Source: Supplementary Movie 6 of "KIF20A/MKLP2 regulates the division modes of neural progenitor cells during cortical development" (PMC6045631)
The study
The authors ask whether KIF20A, which binds the G protein signaling regulator RGS3, influences whether the daughters of dividing neural progenitor cells stay progenitors or become neurons. They use knockdown and knockout in the mouse cortex, and cultured cortical cells.

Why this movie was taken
It is one of a set following single progenitors in culture. Cells were dissociated from E13.5 cortices of Dcx-mRFP reporter mice and infected with lentivirus carrying a control shRNA or an shRNA against Kif20a. The movie's own entry does not say which; the matching figure panel suggests shKif20a-3'UTR. Green is GFP, marking shRNA-expressing cells. Red is mRFP under the doublecortin (Dcx) promoter, which reports an emerging neuronal fate. This is a single small merged green and red view; Movie 5 shows the same cells in phase contrast and RFP. Images were taken every 12 min, starting about a day after infection; the file has 104 frames, about 21 h if none were dropped. No clock or scale bar is visible.

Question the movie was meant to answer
What does the GFP-labelled cell do over time, and which cells, if any, show the neuronal reporter?

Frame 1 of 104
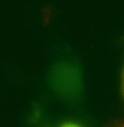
The central cell is probably a cortical progenitor that has not turned on the neuronal programme: it carries GFP, so it has taken up the shRNA vector, but shows no Dcx-mRFP above background. Its GFP is weak and fills a broad, smooth body, as expected of a soluble protein in a spread, interphase cell about a day after infection; low expression or slight defocus could also explain the dimness. Nothing here shows a rounded mitotic cell or a dividing pair.

At E13.5, cortical progenitors either renew themselves or produce neurons, and each division sets the fate of two daughters. In dividing cells generally, KIF20A works at the central spindle and the bridge between daughters late in mitosis (PMC7337490); its partner RGS3 damps G protein signalling, so the pair could link cytokinesis to fate. The experiment asks whether losing KIF20A tips daughters toward neurogenesis. Doublecortin binds microtubules in young neurons, so its promoter reports that commitment, with a delay while mRFP is made and matures.

Neighbours cut off by the field edge carry both signals, so the reporter works in this culture, and some infected cells are already neuronal. A small mRFP-only patch sits in a granular clump in the matching phase-contrast movie, so it is probably debris from a dead cell. Knockdown itself cannot be read from GFP.

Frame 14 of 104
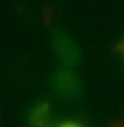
The GFP-labelled cell has divided, which confirms that it was a cycling progenitor. It was still spread about 48 min in, rounded into a smooth sphere by 60 min as cells do in mitosis, and by 72 min was two compact daughters of similar size and GFP content, so anaphase and furrowing took no more than about 12 min. By 84 min both had respread, rebuilding adhesions on leaving mitosis. Their dimming fits the same GFP thinning out in flatter cells, rather than lost expression.

The daughters now differ in shape, one elongated and tapering, the other broader, but shape this early does not show fate. They stay adjacent and do not refuse into one cell; abscission is not resolvable. Clean furrowing does not argue against a Kif20a knockdown, because granule neuron progenitors that lose Kif20a do not fail cytokinesis (PMC8113472).

Neither daughter shows convincing Dcx-mRFP; a faint hint in the broader one is near background. A double-positive neighbour briefly extended a thin process toward the cleft between them, so contact could contaminate that signal.

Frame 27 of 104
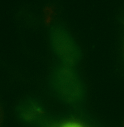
Both daughters have settled into a flat, interphase state and remain side by side about four hours after their division, probably in G1, when fate signals are still being read out. The broader daughter spread and lengthened within the first half hour or so and then largely held that shape, so the sisters now look more alike. The earlier contrast in shape was therefore probably just uneven respreading. Their GFP dims and recovers together, which fits focus or exposure drift better than changing expression.

Dcx-mRFP is still close to background in both. In the last hour the daughter beside the mRFP-only patch shows a slight rise relative to her GFP, from about 0.07 to 0.2, which may be the first sign of the reporter, while the hint in the broader sister has not grown. This does not make the sister a progenitor, because a newly committed neuron must still transcribe the reporter and mature mRFP.

The double-positive neighbour nearest the pair stays motile, reshaping its ruffled edge and drawing back from them, while the one at the far side largely leaves view. Contact contamination is now less likely.

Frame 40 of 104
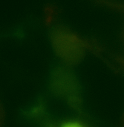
One daughter, the one beside the mRFP-only debris, has probably started the neuronal programme. Her Dcx-mRFP climbs through her whole body from about four and a half hours after division, and by the end of the interval it is roughly four times higher relative to GFP, while her GFP persists. Her sister follows about an hour later and more weakly: her mRFP triples relative to GFP and spreads through her whole soma, reaching about half her sibling's level. The bright GFP-positive cell at the field edge keeps the same balance of signals, so a general exposure change does not explain either rise. Because mRFP must be made and mature before it shows, both promoters probably switched on earlier, perhaps soon after mitosis. The pair may therefore share a neuronal fate but express the reporter at different rates.

Dcx-mRFP-positive processes enter from the field edge later, and one reaches the first daughter near the end, probably a neighbouring neuron exploring with a growth cone. Since her signal came before this visible contact, overlap does not explain it, though it could now add to it.

The sister tapers toward the bright neighbour at the field edge, a shape change that does not by itself indicate neuronal identity.

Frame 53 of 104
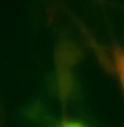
The Dcx-mRFP-positive daughter is now behaving like a young neuron. She puts a thin process across her sister, largely withdraws it, briefly points toward a neuronal process on her other side, then about 8.5 to 9 hours after division sends out a thicker process over the sister. By the end, that process has swollen and its fine tip reaches the bright neighbour, while the cell body has shifted the same way. In migrating neurons, a swelling in the leading process precedes nuclear movement, so this may be the start of translocation, although a simple cytoplasmic bulge is also possible. The process has the same GFP and mRFP mix as this daughter and is continuous with her, so it probably belongs to this cell.

The sister stays rounded, and her own mRFP keeps creeping up: when no process covers her, between about 8 and 8.5 hours after division, it is about half her sibling's relative to GFP. Once the thick process lies over her, her signal cannot be read cleanly.

A strongly Dcx-mRFP-positive neuron, with a thick process, has also moved in from the side.

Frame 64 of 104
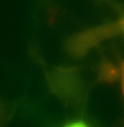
The Dcx-mRFP-positive daughter has reversed its polarity. It withdraws the process it had laid across its sister, is nearly round about 48 min into the interval, and by about 72 min has a new leading process pointing the opposite way. That process then thickens and reaches the field edge while the soma elongates behind it. The earlier swelling therefore did not lead to lasting translocation toward the bright neighbour. Young neurons commonly try several processes before microtubules stabilise one; the touching neuronal process may have offered adhesion here, but that is a guess.

With the overlying process gone, the sister still shows modest diffuse mRFP, weaker than in the first daughter but above its earlier level. This favours a slow or late Dcx response over a strict progenitor fate. It also becomes angular and appears to send out thin extensions, though a band along its upper edge may belong to another cell.

The neighbouring neuron shortens and gathers bright mRFP puncta, probably protein in lysosomes.

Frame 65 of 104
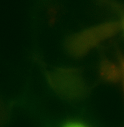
The first daughter holds its new polarity over these 12 minutes: its soma stays elongated behind the leading process that runs to the field edge, without clear further advance. All the cells dim together in both GFP and mRFP, which points to focus or illumination rather than lost expression, so neither daughter's Dcx reporter state can be said to have changed.

The sister is still remodelling. Its angular lower side rounds off, and the extension toward the bright GFP-positive cell is no longer evident, probably because it retracted, although dimming could hide a remnant. A thin process remains on the opposite side, and a faint strand still runs toward the puncta-bearing neuron, though which cell owns it is unclear. Such short-lived protrusions suit an unpolarised young cell but do not identify a neuron.

In that neighbour, the mRFP puncta are rearranged, with the dominant spot replaced by several dispersed ones, consistent with moving vesicles such as lysosomes.

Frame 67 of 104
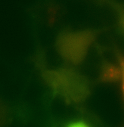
The first daughter has abandoned its second leading process as well. The process still runs to the field edge at 12 minutes, but by 24 minutes it has collapsed to a faint strand. The soma has drawn back into a compact wedge, its blunt end pointing toward the sister. Such fast shortening suits loss of adhesion at the tip followed by actomyosin contraction, before microtubules had stabilised the process. The cell keeps its Dcx-mRFP, so neuronal reporter expression has come before stable polarity.

The sister remodels in the same step: its outline becomes ragged, with short spikes along the lower side, and its opposite extension thickens into a broad arm. Its mRFP looks clearer near that arm, but all cells brighten together, so this does not yet show stronger Dcx promoter activity. A faint band again runs toward the bright GFP-positive cell; the extension I thought retracted may only have been hidden by dimming.

The neighbouring neuron's mRFP puncta cluster and separate again, as mobile vesicles would.

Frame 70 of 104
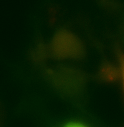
The first daughter is still not stably polarised: it loses the last of its taper toward the field edge within 12 minutes, then becomes a compact dome, and its soma shifts away from that side. A clear gap opens where its pointed end had faced the sister, so it has probably contracted and released or reshaped local adhesions there.

The sister's broad arm spreads into a fan like a growth cone, with several fine fingers, at the end of a thin neck. The neck joins her corner in the matching phase-contrast movie, so the arm is hers even though it swings up against the first daughter's flank by the end. Its mRFP is somewhat higher relative to GFP than in her soma, though still below the first daughter's, which could reflect a cytoplasmic process with no nucleus in it, or some overlap with her sibling.

The sister's soma loses its ragged spikes and becomes smoother. Its mRFP is no stronger relative to GFP, apart from a small spot at the corner near the arm. Overall brightness fluctuates in all cells, so neither daughter's Dcx state has demonstrably changed.

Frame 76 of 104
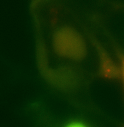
The sister has now polarised, building one long, thick process while the first daughter rounds up. A faint strand leads from the sister's corner past the first daughter by 24 minutes. By 48 minutes it is a continuous process, and it then thickens to a broad, bent end at the field edge as the sister's soma narrows toward its base. Cytoplasm is probably moving into a process stabilised by microtubules, while the nucleus stays in the soma, where phase contrast still shows a dark nucleolus.

This shape would suit a young migrating neuron, but progenitors also grow long processes. The sister's mRFP is about half her sibling's relative to GFP, modest but well above the level just after division.

The first daughter, still clearly Dcx-mRFP-positive, does not round up passively. By about 36 minutes she probably throws a process across her sister, from her lower corner to a splayed tip on the far side, and by 48 minutes it is almost gone, another exploratory extension that did not last. She then becomes a smooth oval. The puncta-bearing neuron's tapered process, running past the first daughter, becomes clearer, and some mRFP puncta appear near its base, probably transported vesicles.

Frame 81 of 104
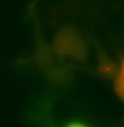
The sister is moving cytoplasm into her process. A swelling forms partway along it by 24 minutes and widens over the hour, while the stretch beyond thins and the original soma shrinks. In the last 12 minutes the swelling sprouts a side branch away from the first daughter. In migrating neurons such a dilation holds the centrosome and forms ahead of nuclear movement (PMC5532600), but here phase contrast still shows the dark nucleolus in the old soma, so nuclear translocation has not begun. The swelling is a little richer in mRFP relative to GFP than the soma around the nucleus.

The first daughter, still Dcx-mRFP-positive, loses its oval shape. Its lower corner tapers toward the puncta-bearing neuron and appears to contact it by 36 minutes, then the contact fades as the cell's underside becomes notched. The thin strand left at the end leads from between the sisters to that neuron, so its owner is uncertain.

A strongly double-positive neighbour pushes in beside that neuron, pulls back and returns larger, showing active motility. General dimming prevents any judgement of reporter change.

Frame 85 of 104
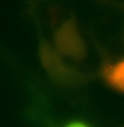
The sister is gathering her cytoplasm into the process while trimming her extra extensions. The side branch is gone within 12 minutes, the far stretch thins to a thread, and the swelling compacts into a smooth spindle continuous with the old soma. That soma also spreads a faint extension toward the puncta-bearing neuron, so cytoplasm is not simply moving one way. In phase contrast the nucleus, marked by several dark nucleoli, remains in the old soma, so this is not translocation. The spindle now shows clearer mRFP, close to the first daughter's balance with GFP, while the old soma stays more GFP-rich. Two soluble proteins in one cell should mix, so the difference is probably one of compartments: free GFP often enters nuclei readily, and the old soma is mostly nucleus. The soma alone would then understate her Dcx response, though overlap with her sibling could add to the spindle's signal.

The first daughter, still Dcx-mRFP-positive, repolarises away from the notch: a point grows into a process reaching toward the field edge by 36 minutes, then shortens, another unstable attempt.

A GFP-only lamella, probably from the bright GFP-positive cell, ruffles and briefly lies along the sister's flank. The strongly double-positive neighbour advances over the puncta-bearing neuron.

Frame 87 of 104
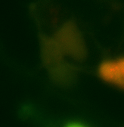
The sister's cytoplasm has stopped gathering into a spindle and is spreading again. Within 12 minutes the swelling broadens toward the first daughter, and by 24 minutes the gap between their upper parts has closed, so they touch or overlap. The old soma shrinks only slightly and still holds the nucleus in phase contrast, while the thread beyond the swelling persists and ends in a small bulb, perhaps a growth cone. This is reversible remodelling rather than translocation. The swelling remains about a third richer in mRFP relative to GFP than the soma, as expected if the soma is mostly nucleus, so the contrast says little about a change in Dcx promoter activity.

The first daughter keeps its Dcx-mRFP and blunts its point further, still without a stable leading process.

A band between the sister and the neighbouring neuron strengthens, then thins to a strand; either cell could own it. The strongly double-positive neighbour pushes a blunt front toward the pair, and the mRFP puncta now lie within its outline, so they may be its own vesicles or an overlapped neuron's. The GFP-only lamella withdraws from the sister's flank and condenses to a rounded tip.

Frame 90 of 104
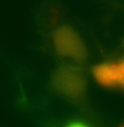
The sister has reversed her polarity, as the first daughter did earlier. Within 12 minutes her swelling slides back toward the old soma, by 24 minutes she is a compact oval with only wisps left along the former process, and by 36 minutes she tapers the opposite way, toward the bright GFP-positive cell. Actomyosin contraction and lost adhesion probably drove the retraction, so the swelling was not lasting translocation. With her cytoplasm regathered around the nucleus and clear of the first daughter, the sister shows diffuse mRFP through her soma, at roughly three quarters of her sibling's level relative to GFP. Overlap cannot explain this, so the Dcx response is her own, slower or weaker than her sibling's.

The first daughter keeps its Dcx-mRFP and rounds its point into a smooth oval, with no stable leading process.

The strongly double-positive neighbour pushes a corner toward the cleft between the sisters. The mRFP puncta shift but stay within it, favouring its own vesicles. The GFP-only lamella spreads into short fingers, briefly joined to the sister's base by a strand of uncertain ownership, then collapses and puts out a thin spike.

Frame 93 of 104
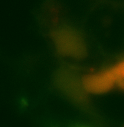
The sister is committing to the new polarity: her taper lengthens into a broad process directed past where the bright GFP-positive cell was, and her soma narrows toward it over 36 minutes. Microtubules probably support this extension, but her earlier reversals mean it may not last. Her diffuse mRFP persists before any contact at 12 minutes, confirming that she makes the reporter herself; the slightly stronger mRFP along her flank later could be spill from the neighbour.

That strongly double-positive neighbour keeps its blunt front facing the cleft at first, then by 24 minutes swings it onto the sister's flank, where it meets or overlaps her. It also becomes narrower, as a crawling cell does when it redirects its front. The mRFP puncta move to its edge, and one finally lies outside its outline, so I was too quick to favour its own vesicles; an overlapped neuron or debris is possible.

The first daughter remains Dcx-mRFP-positive and merely grows a small corner. The bright GFP-positive cell largely withdraws from view within 12 minutes, while the GFP-only lamella alternately contracts and sprouts spikes.

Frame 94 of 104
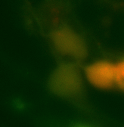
The strongly double-positive neighbour has released the sister within 12 minutes. Its blunt front draws back from her flank, leaving a dark gap, and its body gathers into a rounded bulk with a constriction behind it. A short point remains aimed at the cleft, with a faint strand running toward the first daughter's lower corner, perhaps a retraction fibre or a fine new contact. Loss of adhesion at the front followed by actomyosin contraction would explain this speed.

The sister pulls back too: her soma is rounder and broader, and her taper is reduced to a faint trail. Her commitment to that polarity, as I put it last time, was therefore premature. Clear of the neighbour, she still carries diffuse mRFP, so spill cannot account for all of it; it remains weaker relative to GFP than in her sibling. All cells brighten together, so no reporter increase is shown.

The first daughter stays Dcx-mRFP-positive and compact. The mRFP punctum is no longer evident outside the neighbour, leaving its owner unresolved.

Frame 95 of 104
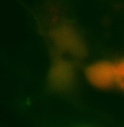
The sister appears to be reversing her polarity again, back toward the side where her earlier long process lay. Within 12 minutes her soma narrows and shifts toward the first daughter, and its outer flank draws out into a broad band that runs past the first daughter and continues as a thin strand toward the field edge. Her opposite taper is now barely visible. Cytoplasm is probably flowing into this new front while the old one loses adhesion, although part of the strand was already faintly present and the band's far end meets the first daughter's corner, so ownership there is uncertain.

The first daughter stays Dcx-mRFP-positive and elongated, still separated from the sister by a dark gap. The strongly double-positive neighbour holds its retracted position and blunts its point; the faint strand toward the pair is no longer clear. The GFP-only lamella collapses to a small spike.

GFP dims more than mRFP in all the cells, so the sister's warmer signal ratio does not show further Dcx promoter activity.

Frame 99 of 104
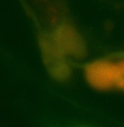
The sister is carrying through her reversal by moving her cell body as well as her front. Within 12 minutes the band beside the first daughter thickens into a process continuous with her soma; over 48 minutes it fills out while her rear rounds up and advances, and the strand toward the field edge thickens. This continuity makes her the likely owner of most of the band, though its far end still overlaps the first daughter. Rear contraction probably pushes cytoplasm forward, but phase contrast still shows a round, nucleus-like body at the rear, so the nucleus is trailing its cytoplasm. Her diffuse mRFP persists, higher relative to GFP in the process than around that rear body, with a few specks along the outer edge, perhaps vesicles; general brightening prevents claiming more Dcx promoter activity.

The first daughter remains Dcx-mRFP-positive and compact, and the gap along her upper flank closes as the sister spreads against or over her.

The double-positive neighbour stays in place while its mRFP puncta shift. A thin GFP-rich link joins its tip to the sister by 24 minutes and persists, its owner uncertain. The GFP-only lamella fades from view.

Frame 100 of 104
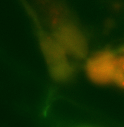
The strongly double-positive neighbour has shifted its contact from the sister to the first daughter. Within 12 minutes its front gathers into a rounded bulk behind which the body is pinched, and it moves toward the first daughter, whose lower corner draws out to a point that meets or overlaps it. The thin link to the sister fades to haze, so it was probably a short-lived protrusion or retraction fibre. The pinch suggests actomyosin contraction pushing cytoplasm forward, and the neighbour's mRFP puncta rearrange as mobile vesicles would.

The sister keeps her forward process and diffuse mRFP, with little further advance of her rear. The first daughter stays Dcx-mRFP-positive; neither shows a clear reporter change.

A GFP-only process with a bright hooked tip appears beneath the sister's rear. It lies near where the GFP-only lamella faded, so that cell probably extended again, although a trailing process of the sister, too thin to show her weak mRFP, is possible.

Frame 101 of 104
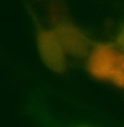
The sister continues her reversal by pulling up her rear. Within 12 minutes her trailing end advances toward the front and her soma becomes a shorter, smooth oval. In phase contrast the round, nucleus-like body that had trailed at her rear no longer stands apart but has merged into the main cell body, so the nucleus has probably moved forward in one step. This fits rear adhesion loss and actomyosin contraction, which is known to push the nucleus from behind in migrating neurons (PMC5532600). Her front is now broad and blunt, with only a thin strand running on to the field edge.

The first daughter loses the sharp lower corner that met the double-positive neighbour. A faint band now leaves her flank and runs over that neighbour's upper side toward a GFP-richer cell entering at the field edge, so contact may have shifted, although any of the three could own the band. The neighbour rounds up, and its mRFP puncta rearrange again.

The GFP-only hooked tip is gone, leaving diffuse haze beyond the sister's rear; it probably retracted or left focus. Both daughters keep diffuse mRFP, but general dimming prevents reading any reporter change.

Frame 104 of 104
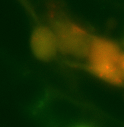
The sister completes her rear retraction, mostly within the first 12 minutes, and becomes a compact oval nearer her front, probably through actomyosin contraction. Her whole cell body, and so her nucleus, has left its former place and moved about one soma width over the last two hours, but the strand ahead stays thin, so sustained, directed neuronal migration is still not shown.

The strongly double-positive neighbour re-extends: it squares up by 24 minutes as mRFP puncta move into its bulk, then meets or overlaps the first daughter. A thin process carrying mRFP specks runs from its lower edge toward the sister's rear, probably its own. The new mRFP patch on the first daughter's upper edge may be her vesicles or the neighbour's. Her band to the GFP-richer cell fades as that cell leaves view. The GFP-only process contracts to a bright tip, then respreads.

The movie thus ends with both daughters of one GFP-positive progenitor carrying diffuse Dcx-mRFP, the sister free of overlap at her centre and at nearly nine tenths of her sibling's level relative to GFP. This supports a division producing two neurons, but without a control it cannot show that KIF20A loss caused it.

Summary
At E13.5, a cortical progenitor's division sets the fate of two daughters. KIF20A and RGS3 may link late mitosis to that choice. Here GFP marks the shRNA vector, and Dcx-mRFP reports a neuronal programme after a delay for protein synthesis and maturation.

The GFP-positive, mRFP-negative progenitor rounded up at 1.0 h, was two daughters by 1.2 h, and both had respread by 1.4 h. The first daughter's Dcx-mRFP became clear at about 5.6 h, some four and a half hours after division, and kept rising. Her sister followed about an hour later, stayed near half her sibling's level relative to GFP until about 16 h, and reached nearly nine tenths of it by the end.

Both reporter-positive cells extended and withdrew processes, probably through actomyosin contraction before microtubules stabilised any of them. The first daughter reversed at about 11–12.6 h, lost that process by 13.2 h, then rounded up apart from brief further attempts. The sister built a long process by 15 h while her nucleus stayed in the soma, retracted it by about 17.8 h, and reversed again from about 18.8 h; this time the nucleus probably followed, at about 20 h. Sustained directed migration was never established. A motile, double-positive neighbour repeatedly met or overlapped the pair late in the movie.

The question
The GFP-labelled cell divides once, and both daughters end Dcx-mRFP-positive, which agrees with the authors' description of the pair as a neuron–neuron division. Frame 1 shows the mRFP-negative mother, frame 6 the mitotic sphere and frame 7 the pair. The first daughter's signal appears between frames 27 and 40, and a weaker rise in the sister begins in the same interval. That rise is not a display change, since a bright GFP-positive neighbour keeps a steady balance of signals, and it is seen when no process covers the sister (frames 47–49 and 57–60) and later when she is clear of her sibling (frames 89–91). In the companion progenitor–neuron movie, one daughter stays almost GFP-only beside a positive sibling, so GFP-labelled daughters do not all gain mRFP. Several neighbours are also Dcx-mRFP-positive. Whether KIF20A loss caused this outcome is not answered: there is no control and the shRNA is inferred. Related work reports that inactivating KIF20A shifts cortical progenitors toward differentiative divisions (PMC8113472), but one pair cannot test that.

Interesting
1. The sisters gain Dcx-mRFP only about an hour apart, but at different rates, with the sister near half her sibling's level for about ten hours. They may inherit fate regulators unequally, or commit together and express differently. The rate difference is clear; the late catch-up is less so, because mRFP looks stronger relative to GFP in processes than around the nucleus, and the sister's cytoplasm had just regathered. Whole-cell quantification over many pairs, with a progenitor marker such as PAX6 or a live Tbr2 reporter, would test this.

2. Dcx-mRFP appears before stable polarity, and both daughters reverse repeatedly. Young cortical neurons normally pass through a multipolar stage of extending and retracting processes (PMC4231986), so this may be ordinary, or KIF20A loss may disturb polarity. The reversals are clear; their cause is unknown. Comparing control, knockdown and shRNA-resistant rescue cells with centrosome and nuclear labels would help.

3. The daughters stay neighbours for nearly 20 h, yet their mRFP differs from about 5.6 h. Freely shared cytoplasm should equalise, so abscission, or at least a diffusion block, was probably complete by then. KIF20A, RGS3 and a G protein subunit are reported together in the bridge between dividing progenitors (PMC7446295), so when it closes could matter for fate. I am moderately confident of the block. Photobleaching one daughter's GFP and staining for midbodies would test it.

